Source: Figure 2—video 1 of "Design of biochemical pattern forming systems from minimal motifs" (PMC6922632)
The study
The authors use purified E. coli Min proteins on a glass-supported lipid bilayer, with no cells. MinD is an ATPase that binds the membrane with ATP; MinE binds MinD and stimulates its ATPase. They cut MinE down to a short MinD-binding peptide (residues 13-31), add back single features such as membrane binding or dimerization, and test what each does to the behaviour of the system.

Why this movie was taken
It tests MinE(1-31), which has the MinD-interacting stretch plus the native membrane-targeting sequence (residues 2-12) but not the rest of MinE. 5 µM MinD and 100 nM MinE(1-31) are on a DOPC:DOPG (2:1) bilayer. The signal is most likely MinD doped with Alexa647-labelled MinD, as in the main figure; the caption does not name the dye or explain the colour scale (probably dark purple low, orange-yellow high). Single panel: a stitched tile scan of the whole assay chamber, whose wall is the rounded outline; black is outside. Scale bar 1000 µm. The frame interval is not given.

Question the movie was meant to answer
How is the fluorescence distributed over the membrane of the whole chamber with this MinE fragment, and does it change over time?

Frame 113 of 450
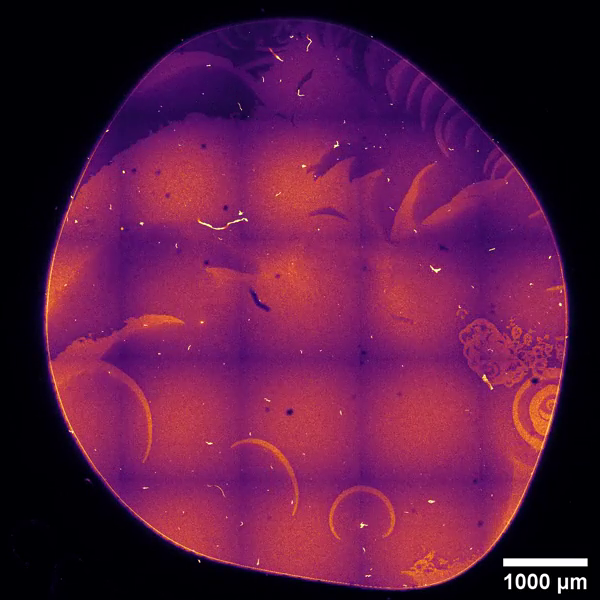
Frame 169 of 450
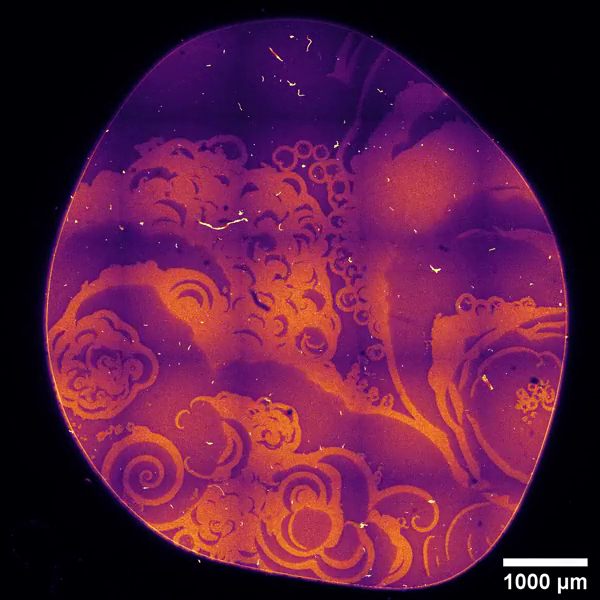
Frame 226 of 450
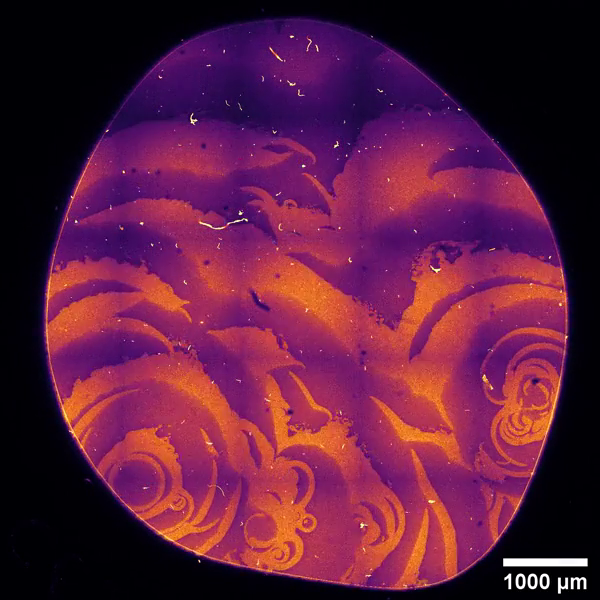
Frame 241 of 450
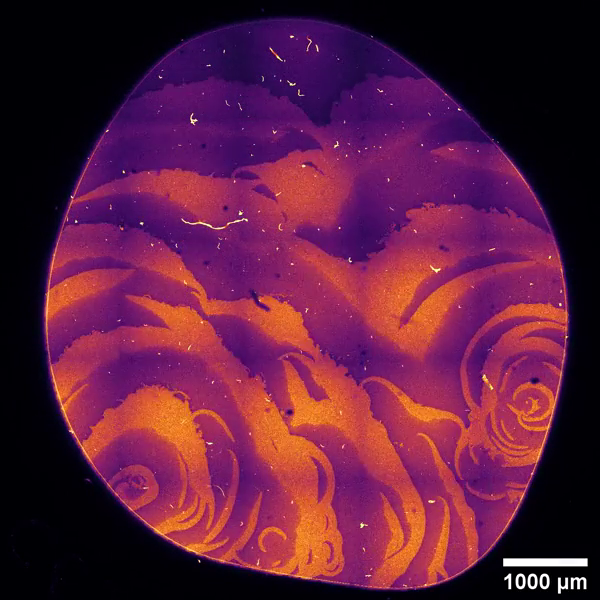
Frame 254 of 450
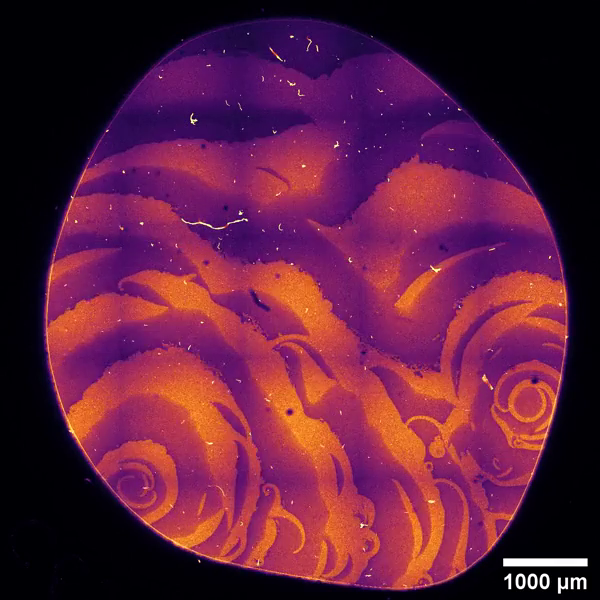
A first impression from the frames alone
One fixed site starts MinD rings again and again, long before it becomes a pacemaker. The contact sheets show a MinD ring on or very near this speck at frames 103-116, a small target there at 205-218, a new ring at 282-283, multi-turn rings at 295-310 and a large target at 385-423. My notes counted this source only from frame 283, so the reuse was missed. Between episodes other waves erase the pattern, so wave memory alone is an unlikely cause. A lasting local difference, such as adsorbed aggregate, lipid heterogeneity or locally higher MinD, may lower the recruitment threshold. The shift to a neighbouring coil at 436-449 shows that it biases nucleation without strictly pinning the wave. The cause is a guess.

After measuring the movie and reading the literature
One fixed spot repeatedly restarts Min protein rings
In one dish of purified bacterial Min proteins, new protein rings were born within about 70 µm of the same tiny fixed speck on four occasions, although other waves swept over it in between, while the 24 other specks present early on did not act this way; whether the speck itself is the cause was not tested.

What causes this effect is untested, and it rests on one site in one chamber. Within that limit, the observation holds.

Purified MinD and a short MinE fragment form restless, millimetre-scale waves. One small bright speck in the lower chamber does not move and is saturated in every frame sampled. Four rings or spirals are born at it. At frame 91 a faint arc appears against it and grows into one open ring; the fitted centre stays put as the radius grows from 10 to 42 px, so it was born there, but 60-70 µm above the speck. Other waves cross. At 192-194 an arc leaves its edge and becomes a target. After further sweeps, arcs at 266-277 become a spiral. At 361-362 a tiny concentric ring starts a long target phase, ending near 420; later coils arise beside it. The first three starts are separated by a real loss of the source; the fourth is not.

Over frames 91-450 the strongest source in the chamber lies about 6 px from the speck. It is active in 15 of 40 windows, against 0.68 at random positions; the other 24 early specks score 0 or 1. The speck lies on a tile seam, but most of the seam is neutral or a sink.

Several measurements count against making more of this. Over frames 91-180 alone the site is unremarkable (22nd percentile). By number of separate episodes about 0.6% of random positions match or beat it. Two other strong sources have no comparable speck, and a rough area estimate gives a 3-4% chance that a source falls so near a speck by luck. Two of the four births happen as a wave breaks or leaves. No clear local MinD difference was seen.

In video 2 the two most active specks are sites of early waves, but only 2 of 25 detected starts lie within 8 px of a speck (chance 4.3%), and no speck is reused after the chamber has been swept. So reuse is not repeated.

The paper calls the movie chaotic and reports no fixed sources; Figure 2 and its supplements show other conditions or a titration. The nearest Min paper opened describes moving spiral defects. Heterogeneities acting as pacemakers are textbook behaviour of excitable media. I therefore rate this as a new case of a known kind: the fixed place is well measured, the role of the speck is plausible (55%), and the mechanism is open.

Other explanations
1. Wave memory or a long-lived core that stays near. For: activity within 271-411 nearly joins, and the score stays 0.59-0.76 at 341-351; two speckless sources persist. Against: isolated ring at 91, then a score of -0.66 at 141 before the 192 birth, and 0.06 at 241 before about 270. Likely explains much of 271-411; 15-20% as sole cause.
2. Large-scale gradient (lower chamber brighter and more active). For: the strong sources lie in the lower half. Against: within the lower chamber 0.13% of random positions match. Contributes, not sufficient.
3. Tile seam artefact (speck lies on the x = 360 seam). Against: rings cross it unbroken and most of the seam is neutral or a sink. About 3%.
4. Passing rings mistaken for births. Excluded for ring 1 by circle fits, and for 192 and 361 by frame-by-frame views.
5. Passive obstacle that only breaks waves. For: 192 and 266-277. Against: 91 and 361 show no attached broken front. Possible co-mechanism.

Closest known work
Nearest opened: PMC8175580 (keyword passages): Min waves in flat chambers with spiral defects that continually form, annihilate and move. Same: irregular Min wave sources. Differs: full-length MinE, moving topological defects, no fixed site. Left as new: one fixed place reused by Min waves.
PMC5473585 (keyword passages): MinE membrane-targeting mutants change wavelength and modes; no fixed nucleation sites in the passages found.
PMC8479871 (abstract only): local membrane curvature pins and guides excitable waves in cells.
PMC11496997 (abstract only): particles at fixed places trigger or block excitable corrosion waves; closest in logic, not biological.
Established knowledge, not looked up: dust or bubbles act as pacemakers in Belousov-Zhabotinsky media. Seven searches found no paper on speck-linked Min sources; they cover titles and abstracts of open papers only, and the main non-open Min papers were not read.

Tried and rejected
Stage drift: none. Near-identical frame pairs (around 50 and 251): do not affect the births. Tile seam as source: not supported. Local MinD difference before ring 1: none clear, but weak because of speck glare. Ring period: annulus peaks 6-59 frames apart, contaminated by passing waves, so no pacing period is claimed. Video 2 start detector: 2 of 25 starts within 8 px of a speck, close to the 4.3% chance level; it also missed the 306,177 site; specks were picked from frames 1-45 and I did not check that they predate the waves. Not run: a permutation test of the source-to-speck distance, and a speck test in video 3.

